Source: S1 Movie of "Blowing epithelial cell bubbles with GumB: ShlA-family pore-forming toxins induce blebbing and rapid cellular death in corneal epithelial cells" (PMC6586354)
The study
The authors put bacteria that can cause contact lens-associated eye infections, mainly Serratia marcescens, together with human corneal epithelial cells in culture, and use microscopy, viability stains and bacterial mutants to ask whether and how the bacteria alter the shape and survival of the cells.

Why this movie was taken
It is the mock control for live imaging of the same cell line with bacteria. It shows HCLE cells, a human corneal epithelial cell line, in a glass-bottomed dish without bacteria; elsewhere in the paper, mock means addition of bacterial growth medium (LB). Single greyscale panel of live cells; no fluorescent marker is mentioned for this movie, and the exact contrast method is not stated. Viewed at 400X (40X objective). The printed clock runs from 00:00 to 03:00 (hours:minutes) over 19 frames, so about 10 min apart if evenly spaced. No scale bar.

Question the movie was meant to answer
What do the shape, surface and position of the cells do over three hours when no bacteria are added?

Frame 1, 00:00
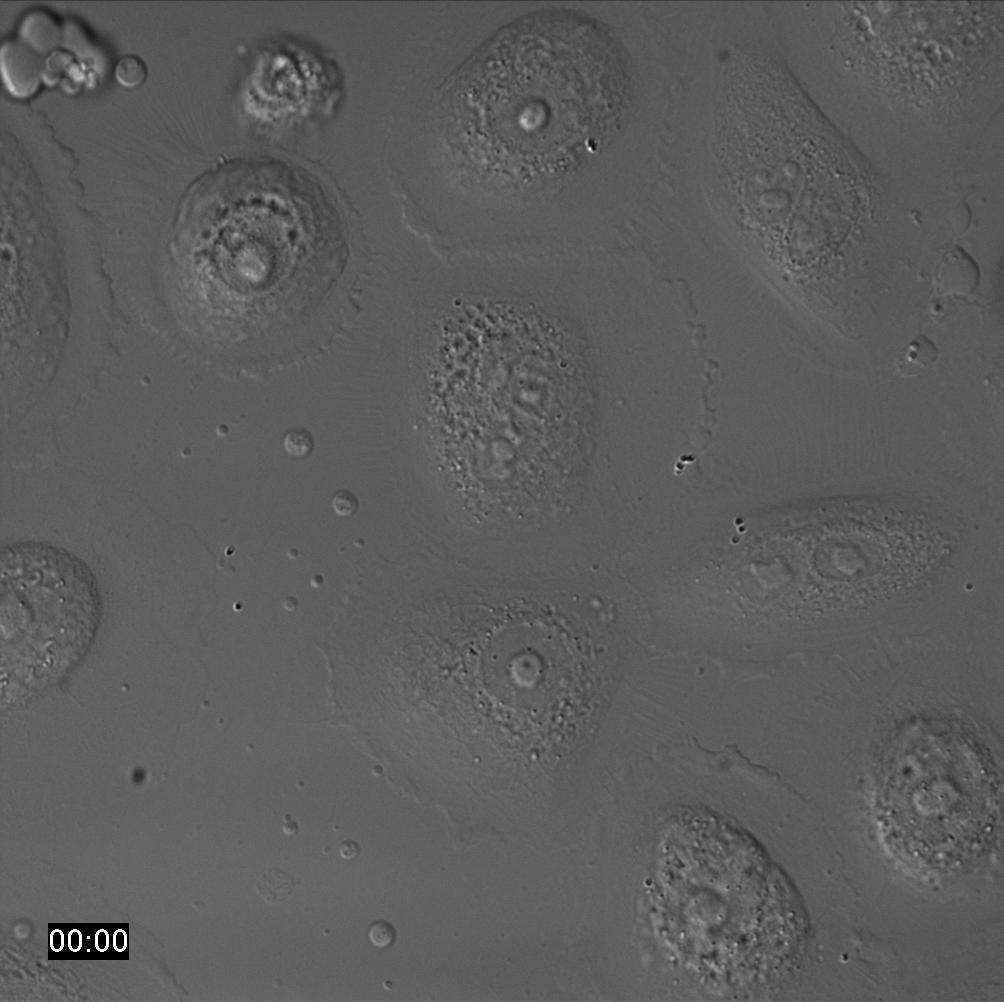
Human corneal epithelial cells (HCLE) are attached to glass and mostly well spread, the resting state against which any bacterial effect has to be judged. In the eye, this epithelium is the surface barrier that contact lens-associated bacteria meet. In culture, integrin adhesions hold the cells down, actin polymerisation pushes out their thin margins, and cortical actin and myosin resist internal pressure; if the membrane detaches from that cortex, a bleb swells out.

Most cells here have a thick central body, with the nucleus, one or more prominent nucleoli and a collar of granules that are probably mitochondria, lysosomes and other vesicles. The right-hand cell has two separate nuclear outlines, each with a nucleolus, so it is probably binucleate. Around the bodies, very thin lamellae reach toward neighbours and end in scalloped, ruffled edges, which suggests active protrusion, though one frame cannot show movement. Fine radial striations between some cells may be actin bundles or retraction fibres. The cells are not tightly packed, so they have room to move.

The culture is not perfectly uniform at the start. One small cell is rounded, and a cluster of smooth swollen vesicles near it looks like a blebbed, dying or dead cell. Two smooth, translucent swellings also lie at the right margin of the field, the larger about one and a half nucleolus widths across; they could be small blebs or folded membrane of a cell mostly out of view. All precede the observation period, so they are background. The next three hours test whether the spread cells keep their smooth surfaces and adhesion without bacteria.

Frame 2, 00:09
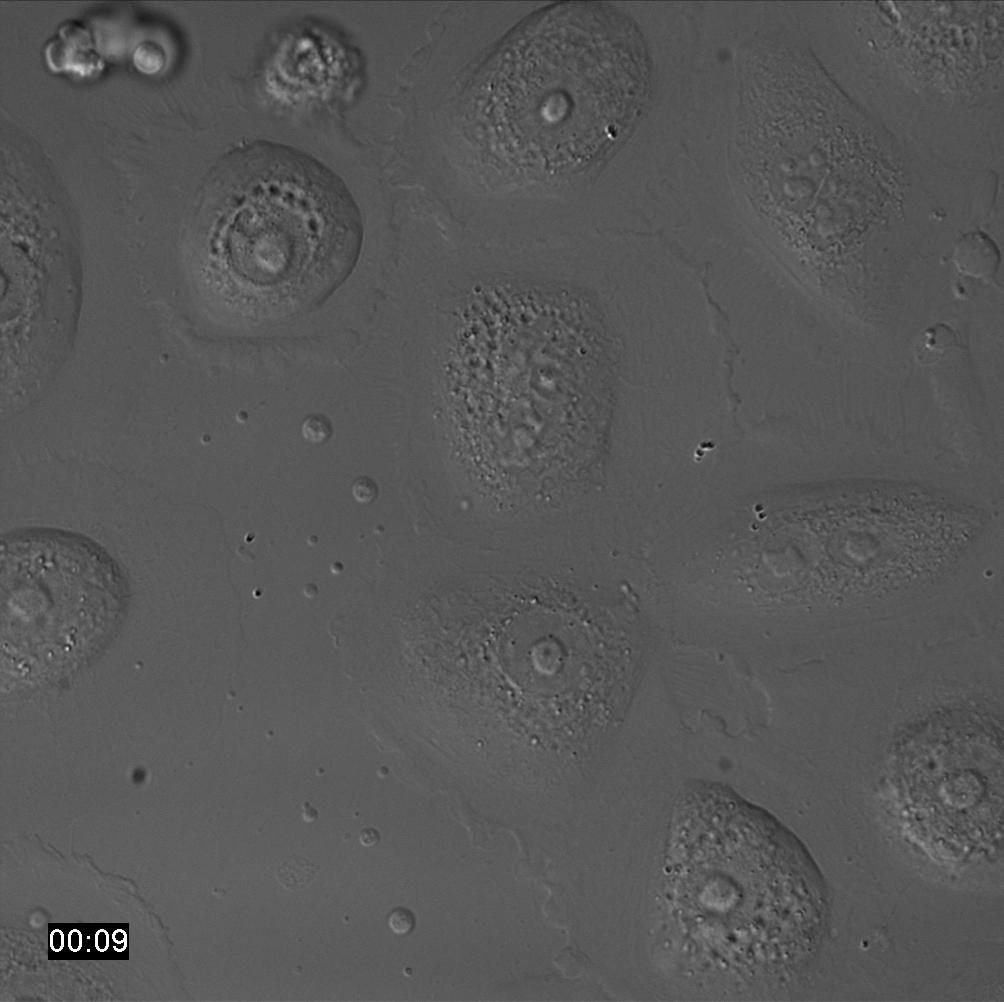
The spread HCLE cells stay anchored while continually rebuilding their thin margins. Bodies and substrate particles shift together; beyond that shared shift, nuclei move by no more than about a third of a nucleolus width, so nearly all of this displacement is stage drift rather than migration.

The lamellae, by contrast, change within nine minutes. The scalloped ridge above the lower right cell is gone, and the open space it shared with the lower central and right-hand cells has shrunk to a small ragged opening, as if their lamellae are spreading into it. A wavy free edge now runs below the lower central cell and on along the lower right cell, and the cell at the lower left corner pushes out a clearer ruffled front. This supports the earlier reading of active protrusion. Probably Rac- and Arp2/3-driven actin assembly pushes the membrane out, and weakly attached parts fold back as ruffles.

The rounder cell at upper left also protrudes: the scalloped fringe below it broadens into a folded band that reaches slightly farther, while its bumpy body surface becomes smoother. At the right margin, the larger smooth swelling stays round and the smaller flattens into a long fold. No spread cell in full view shows a new bleb. The swollen vesicle cluster near the small rounded cell has rearranged, consistent with loosely attached remains.

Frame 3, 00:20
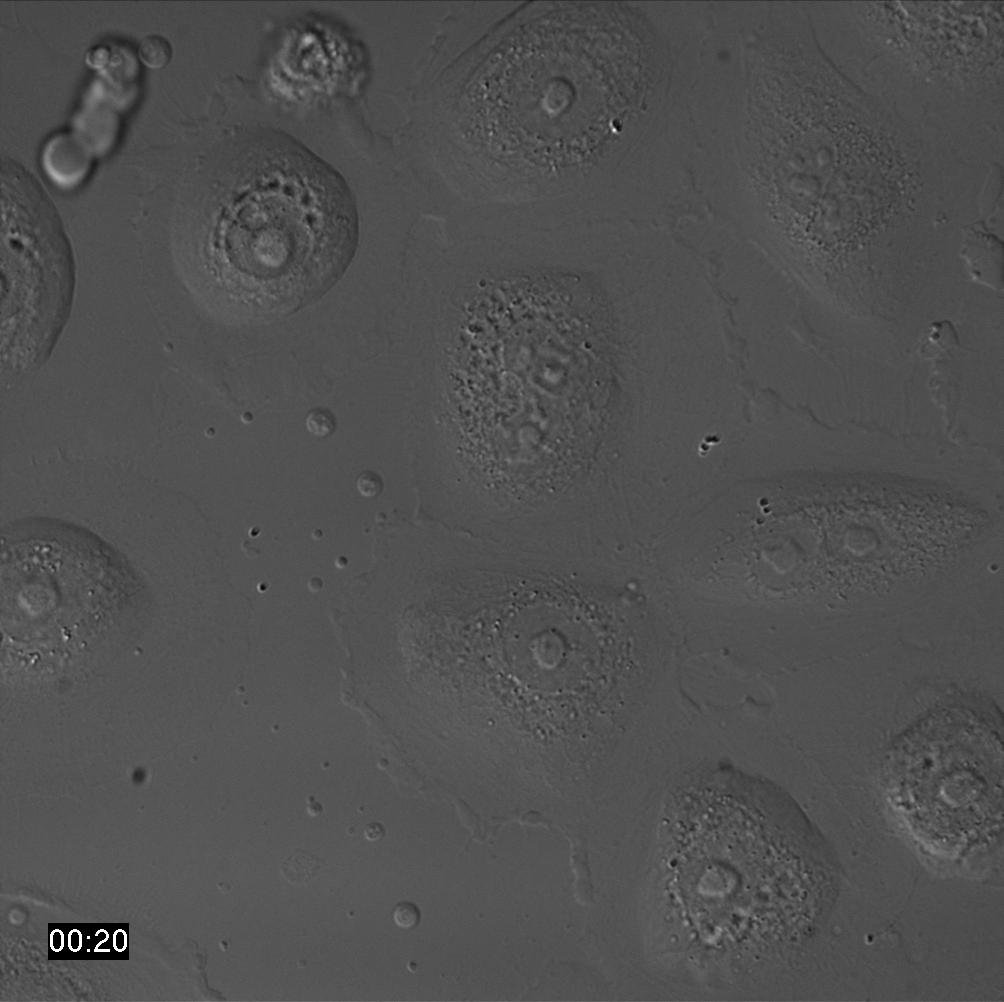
The HCLE cells keep remodelling in place: nuclei and granule collars shift with the substrate particles, so bodies barely migrate, while margins extend in some places and withdraw in others. Where the lower central and lower right cells meet, their wavy free edge has drawn back slightly, leaving a narrow ridge along the lower right cell, probably that cell's own folded margin. The lower central cell keeps its corner below and gains a more ruffled left side, and new ruffles lie beneath the upper right cell. The lower left corner cell has withdrawn the top of its front but kept a frilled edge to the right.

Thick regions change too. The left-edge cell is more compact and sharply bounded, whereas the top cell's right shoulder has flattened outward, probably because local actomyosin contraction and adhesion turnover redistribute the cytoplasm.

The ragged opening between three lamellae has narrowed to a smaller oval, so the gap is closing as their margins spread. The larger swelling at the right margin has lost its smooth dome and become a ragged fold, so it was either a small bleb that collapsed or a lamella that had curled. The vesicle cluster has become a swollen chain, but the spread cells in full view still show no obvious blebs.

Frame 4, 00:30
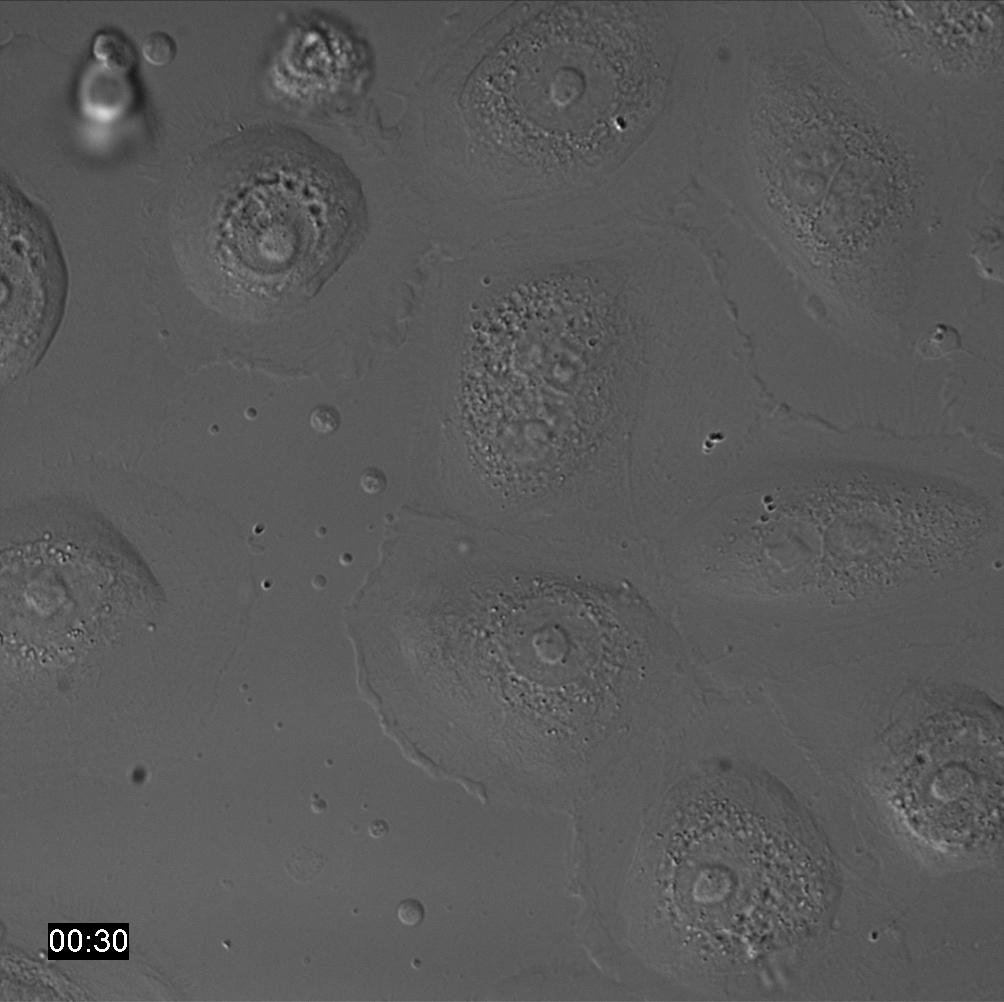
The HCLE cells keep turning over their margins, and the balance differs from cell to cell. The lower central cell has drawn in its free left edge, which has changed from ragged to a nearly continuous thick ridge. Probably actomyosin pulls the lamella back as adhesions release, piling membrane into a fold. The lower left corner cell has also lost its frilled front.

Two cells do the opposite. The narrow ridge beside the lower right cell has lengthened into a ruffled margin of that cell, which is spreading. The rounder upper left cell has fresh ruffles marking thin lamella well below and to the right of its body, and its thick body has changed from a smooth arc to a folded, angular shoulder.

The small oval gap between lamellae has closed. Some nuclei, such as those of the top and lower right cells, shift a little more than the substrate particles, by about a third of a nucleolus width, so there may be slow crawling. Curled, paired membrane edges now stand over the lower right cell, below its nucleus; they may be upright folds of its upper surface or attached remains. The vesicle chain has tipped out of focus, as loose remains would, and the spread cells show no clear smooth blebs.

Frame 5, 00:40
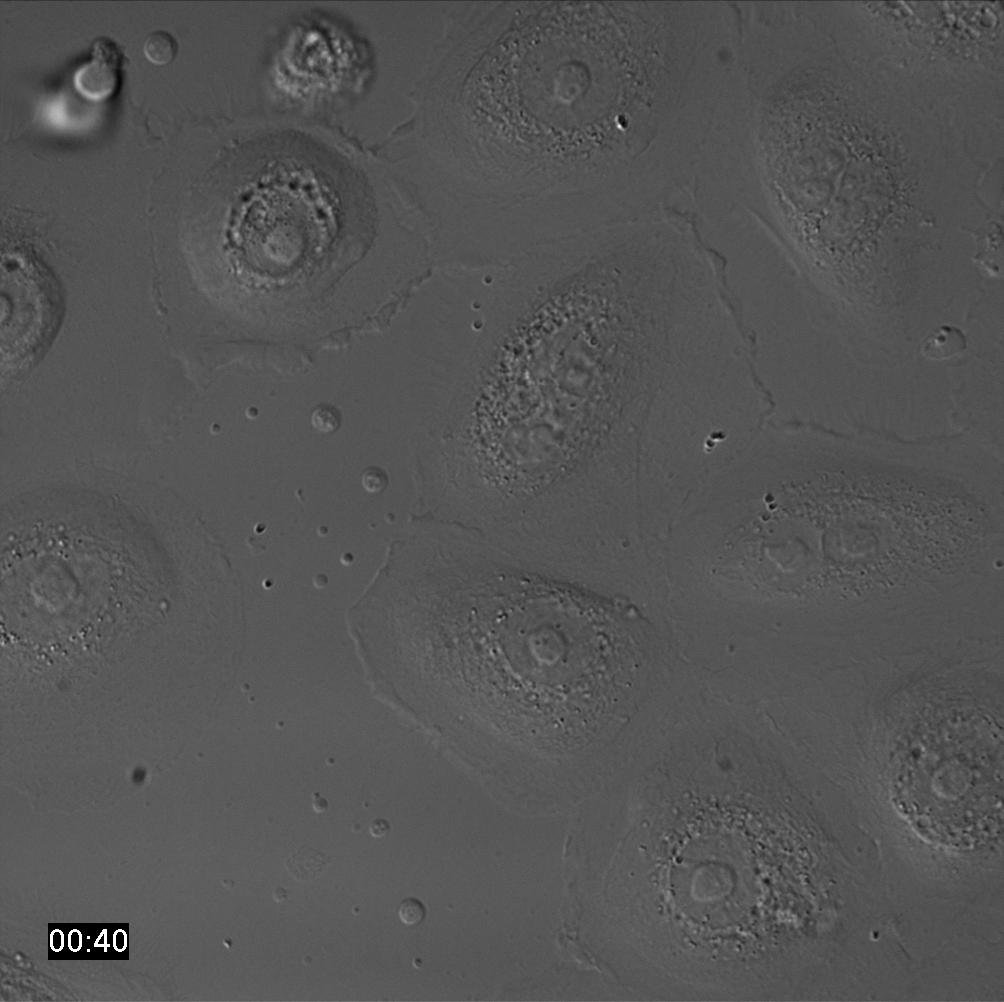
The HCLE cells switch between thick and spread forms within ten minutes, mostly without leaving their places. The rounder upper left cell now has scalloped membrane around most of its perimeter, extending farthest below and to the right, while the angular shoulder of its body has smoothed. It is probably spreading in nearly all directions: actin assembly advances the margin as cortical tension relaxes and cytoplasm flattens outward. The lower left and lower right cells flatten too, their steep borders giving way to thin cytoplasm around the nucleus. At the left edge, another cell has lost the upper part of its steep border, and thin, ruffled membrane lies there instead.

The central cell does the reverse. Its granular body narrows into a slanted oval, and the left side withdraws past small particles that keep their place with the substrate, so this is real shape change, probably actomyosin contraction, and not stage drift. The lower central cell's thick marginal ridge has thinned and drawn in slightly.

The curled membrane over the lower right cell now lies to the side of its nucleus, so it is mobile. No spread cell shows a clear bleb, so large reversible shape changes belong to the uninfected baseline.

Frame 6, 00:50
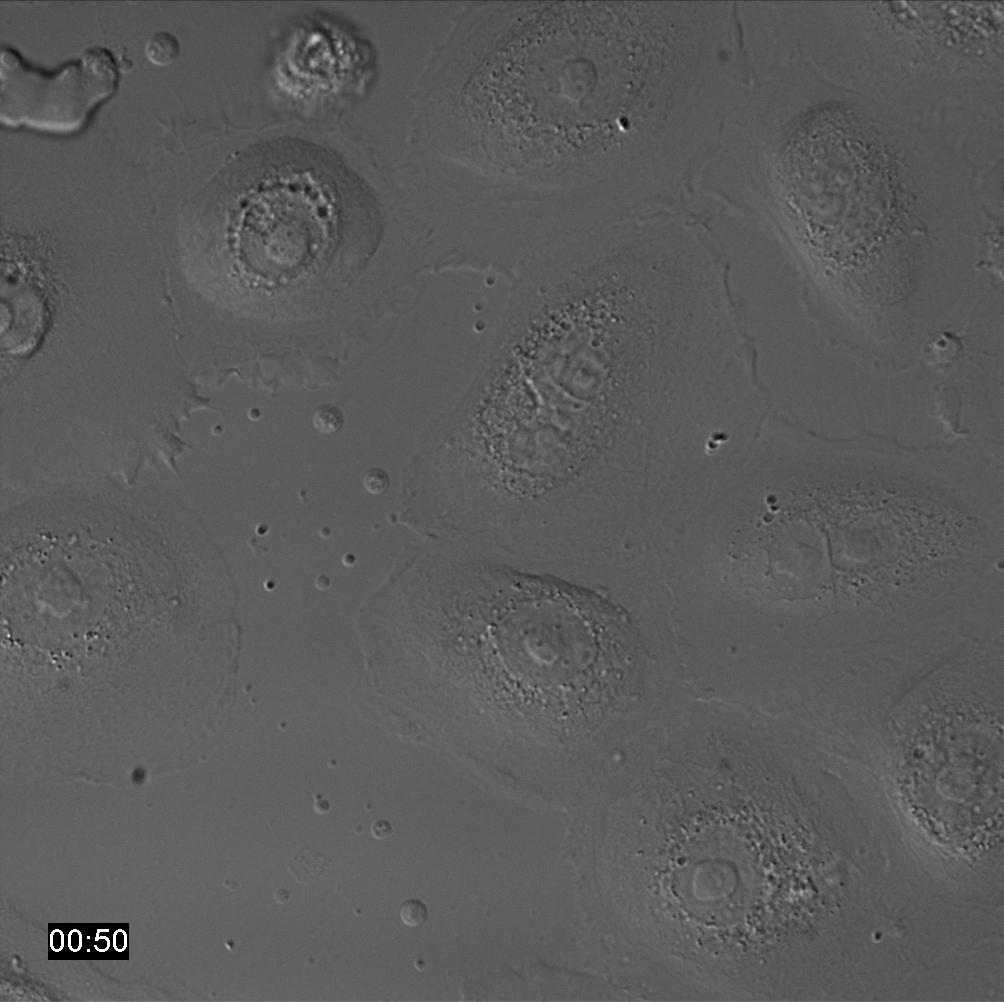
The HCLE cells keep trading spread and compact shapes. The left-edge cell continues to flatten: its steep border has dissolved into thin granular cytoplasm around the nucleus, and a spiky front now fills the gap between its upper and lower neighbours. This front is probably its own lamella, with Arp2/3-driven ruffles folding back where adhesion is weak.

The upper right cell does the opposite, its diffuse body tightening into a sharply bounded oval, probably by actomyosin contraction. The upper left cell loses the scalloped edge on its right but keeps ruffles below, so its near-radial spreading was not sustained. The lower central cell's marginal ridge has flattened, as if the folded membrane re-spread.

A sharp crease appears where the right-hand cell's two nuclei, separate at the start, now adjoin, so it is probably their shared border as the cell body shortens. Similar creases among the nucleoli of the central cell may also be borders between nuclei or lobes, or envelope folds; a slight focus shift could also reveal them. The spread cells show no clear blebs.

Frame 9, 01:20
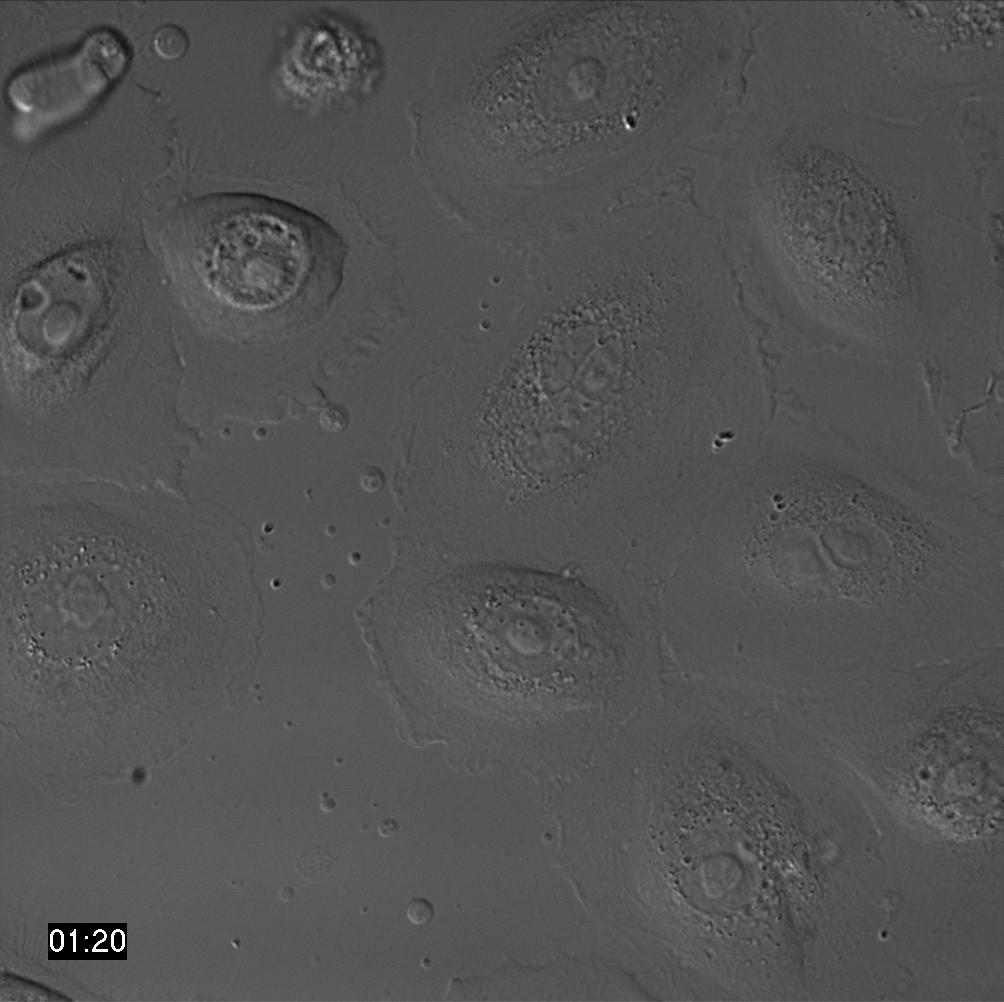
The left-edge HCLE cell now crawls as well as reshaping. Its nucleus and granular cytoplasm advance into view far more than the substrate particles shift, by about a nucleolus width and mostly in the last ten minutes, and thin, ruffled membrane still lies ahead. This supports the front being its own lamella. Probably new adhesions hold the front while actomyosin draws up the body.

Its upper left neighbour first extends ruffled membrane below, as far as a rounded particle. Its body then shifts down and left, tightening into a pointed lens with a steep upper border. The lower central cell also moves left toward a new ruffled margin.

The right-hand cell's two nuclei stay pressed together, and the central cell's creases now outline adjoining rounded profiles, which also look like nuclei or lobes of one nucleus.

The tiny bright vesicles on the lower central cell's upper border, present since the start, now stand out against its steeper edge; they are too small and persistent to count as new blebbing. Curled membrane still sits beside the lower right cell's nucleus. No spread cell shows widespread blebbing.

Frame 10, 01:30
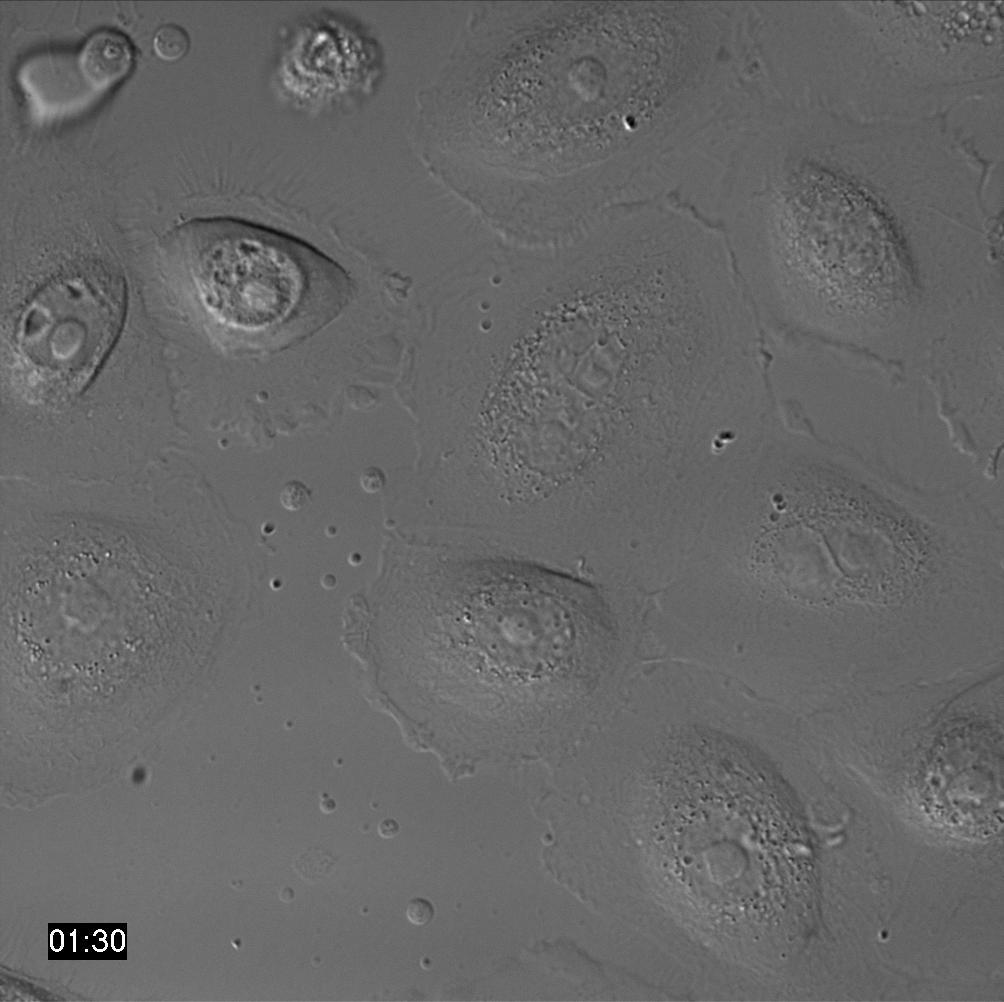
The upper left HCLE cell now looks polarised and is crawling away from its upper border. Its body moves farther down, by somewhat less than a nucleolus width, while fixed particles stay put. Its upper border steepens, and fine radial lines fan out beyond it, probably retraction fibres still attached to the glass as actomyosin pulls the rear in.

At its front, ruffles pass one small particle, which moves back toward the nucleus, as expected if actin retrograde flow carries it over the lamella. The larger rounded particle that the front had reached now lies well below it, so it was loose; the lamella may have pushed it.

The left-edge cell's body advances only slightly and regains a steep border facing this neighbour. The top cell extends a broad margin downward, and the lower central cell's ruffles advance leftward. Its attached vesicles stand out as a small spur. The lower right cell's body gains a steeper side, and its curled membrane now projects there as thin, looped edges, more like an upright ruffle or attached remains than a smooth bleb. No spread cell shows clear blebbing.

